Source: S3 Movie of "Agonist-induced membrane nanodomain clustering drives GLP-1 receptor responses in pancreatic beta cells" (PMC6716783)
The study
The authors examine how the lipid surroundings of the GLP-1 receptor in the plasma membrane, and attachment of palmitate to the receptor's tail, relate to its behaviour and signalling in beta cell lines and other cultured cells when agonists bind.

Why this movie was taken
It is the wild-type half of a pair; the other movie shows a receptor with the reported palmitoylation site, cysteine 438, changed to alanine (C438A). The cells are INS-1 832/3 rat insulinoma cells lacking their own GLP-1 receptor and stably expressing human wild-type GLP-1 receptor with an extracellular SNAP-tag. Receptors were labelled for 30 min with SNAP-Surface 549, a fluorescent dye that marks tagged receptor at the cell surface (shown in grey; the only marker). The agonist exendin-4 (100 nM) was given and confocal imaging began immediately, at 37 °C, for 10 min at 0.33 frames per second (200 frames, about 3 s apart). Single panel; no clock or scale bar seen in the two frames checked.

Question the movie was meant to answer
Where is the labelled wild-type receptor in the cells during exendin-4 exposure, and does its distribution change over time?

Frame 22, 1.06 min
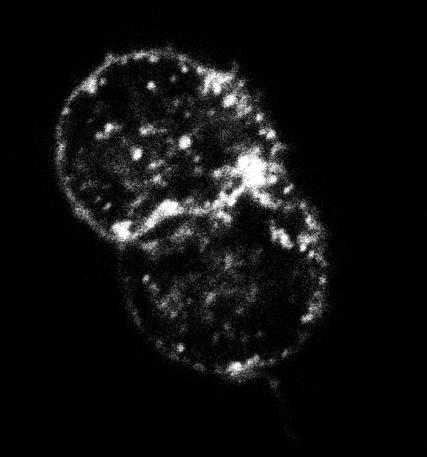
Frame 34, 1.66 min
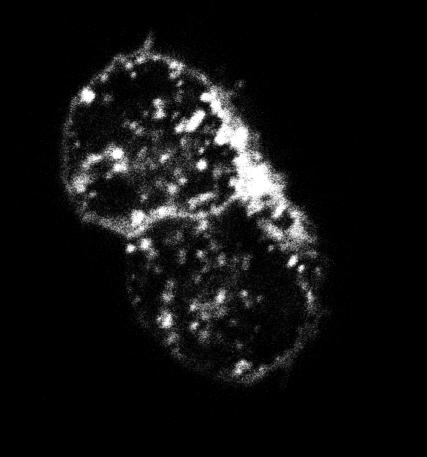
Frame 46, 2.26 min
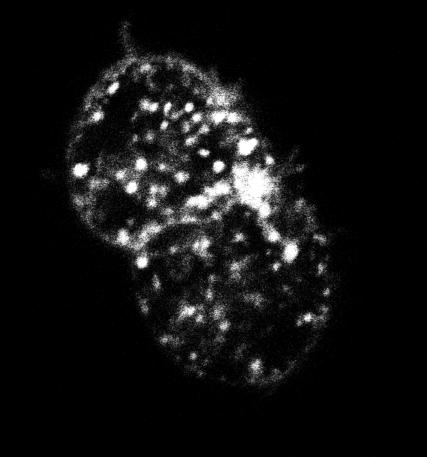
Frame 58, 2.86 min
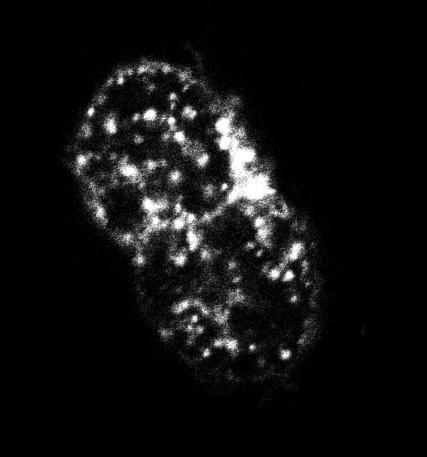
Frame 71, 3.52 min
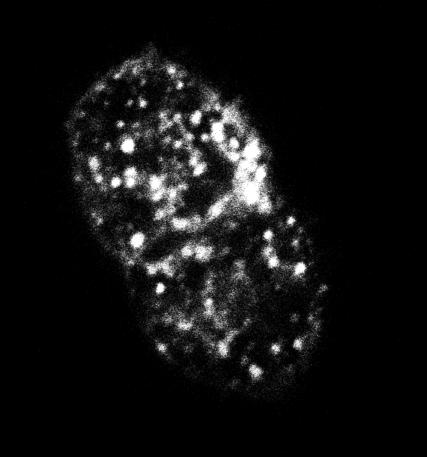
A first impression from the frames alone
The two neighbours gather internal receptor on facing sides of their contact. Seen: at 0.25-0.55 min a hazy wedge in the upper cell runs to the contact between two signal-poor areas, and by 0.55 min haze lies on the lower-cell side too. Later the upper cell's central store and contact accumulation face a diffuse lower-cell cloud near the contact, while the lower cell's far half and parts of the cortex at the free margins become sparse (clearest 8.24-10.00 min). Notes treat the upper-cell store and lower-cell depletion separately; together they look like mirror polarity. Established: endosomes move along microtubules toward organising centres, and newly divided sister cells can orient recycling traffic toward their shared bridge. Inference: the pair could be recent sisters, or cell contact could orient centrosome and Golgi. The early wedge suggests the layout existed before most receptor was internalised. Tilt or one cell partly overlying the other could produce the same picture.

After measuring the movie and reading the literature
Two touching cells store receptor facing each other
In one pair of touching insulin-producing cells, swallowed receptor ended up on the sides facing their shared border, but only in the last two minutes was this steady, and cells in two other movies that were not part of such a pair were just as lopsided.

Two touching INS-1 cells swallow labelled GLP-1 receptor after exendin-4. The first reader proposed that both gather it on the sides facing their contact, as a mirror pair, from about frame 6 onward. The tests that would show a cause (depth, organelle markers, division history, many pairs) cannot be run here: there is one pair, one marker and one plane.

A continuous mirror layout is not confirmed. In frames 14-90 the upper signal is pulled sideways by a bright right margin and both cells face the contact in at most 5 of 15 samples. In frames 91-160 the lower cell turns away. Early on the lower cell leans to the contact and a wedge is visible in the upper cell, but the upper direction depends on how much cortex is removed. Contact length and outline change meanwhile, so shape or focal plane changed.

The late picture is real in this pair. In frames 161-198 the contact-side third is 2.6 (upper) and 4.8 (lower) times brighter than the far third, with centroids about 10 degrees from the contact normal. Both face in 8 of 8 samples under seven settings, and this survives equal exclusion of all edges. Glare falls away within tens of pixels, whereas the lower cloud is a plateau of about 80 pixels. Its motion is unrelated to the upper store's (r 0.05, against 0.46 within the upper cell). Near-contact brightness in the two cells does rise and fall weakly together (r 0.33), so overlap or shared focus change is not excluded.

Is a tight pair needed? Late lopsidedness is 0.14-0.19 of a cell radius in the pair, 0.14-0.28 in the S4 cell and 0.13-0.20 in the S1 CHO cell. The S4 store sits beside a nucleus-like void and does not clearly point at its dim upper-right neighbour. Fig 2F shows a store against the stained nucleus. The simplest reading (about 60%) is the usual one-sided store in each cell, facing by chance or by the plane seen. Orientation by contact or recent division remains possible (15-20%) but is untested.

The paper uses this movie only for loss of surface receptor. Fig 2E shows a MIN6B1 cluster with receptor inside and several nuclei outside, uncommented; Fig 8E-F gives no clear support. Endosome delivery to the contact of two-cell MDCK groups is known, and islet beta cells point cilia at a shared space. At most this is a new case of a known kind, n = 1 pair.

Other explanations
1. Real contact- or division-oriented centrosome, Golgi and recycling layout (about 15-20%). For: late alignment within about 10 deg in both cells; early lower-cell cloud. Against: 1 pair; facing lost in mid-movie; no organelle marker. The S4 cell gives no clear support: its late store points 5-21 deg (image right), while the dim upper-right neighbour lies roughly 45 deg up by eye, and dim material lies on other sides too.
2. Tilt, focus change or one cell partly overlying the other (about 15%). For: large changes in area, contact length and brightness; shared intensity fluctuation r 0.33; store direction in S1 is unstable before the late window. Against: lower-cloud motion independent of the upper store; sharp early contact with signal on both sides.
3. Lateral light spill from the bright upper cell or contact (under 5%). Against: halo gone within tens of pixels; lower cloud has a plateau.
4. Uptake or recycling at the contact itself feeding both sides. A bar along the contact is seen mainly late and its side cannot be resolved. Untested.

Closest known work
Nearest opened: PMC4976216 (passages): MDCK daughters send Rab11/FIP5 endosomes to the midbody and apical initiation site between them. Same: endosomes gathering at a sister contact. Differs: epithelial cells in Matrigel, markers, known division.
PMC11609601 (opened): MDCK doublets endocytose apical protein from the periphery and deliver vesicles to the cell-cell contact. Differs: apical cargo, lumen formation.
PMC5394774 (opened): in intact islets neighbouring beta cells project cilia, with centrioles at their bases, into a shared space. Differs: tissue, no receptor traffic.
PMC7664906 (opened): GLP-1R post-endocytic sorting; returned passage says nothing on orientation to neighbours.
PMC2930853 (abstract only): E-cadherin orients centrosomes to the niche contact in fly germline stem cells.
Left as new: only that internalised GLP-1R in one INS-1 pair shows a late facing layout. I found no report of that in ten searches or fewer.

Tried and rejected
- First segmentation cut off the dim lower margin late, understating lower-cell near/far and giving L angle 41 deg; redone with a lower threshold and convex hulls.
- First S1/S4 comparison used one cortical exclusion. Repeated at three: S4 late store is stronger and points image right, so my earlier note that it leans 22-37 deg towards its upper-right neighbour is withdrawn. Its apparent early axis swing at 22 px disappears at 46 px, so it was cortex, not focus.
- Light spill tested and rejected. Overlap tested by motion: less likely, not excluded; the first attempt failed with a code error.
- Intensity cap, background only, wider exclusion and contact shifts: late result stable, early upper-cell angle not.
- No sub-0.5 frame difference was printed, so no exact repeated frames.
- Not possible here: depth, organelle markers, division history, more pairs.

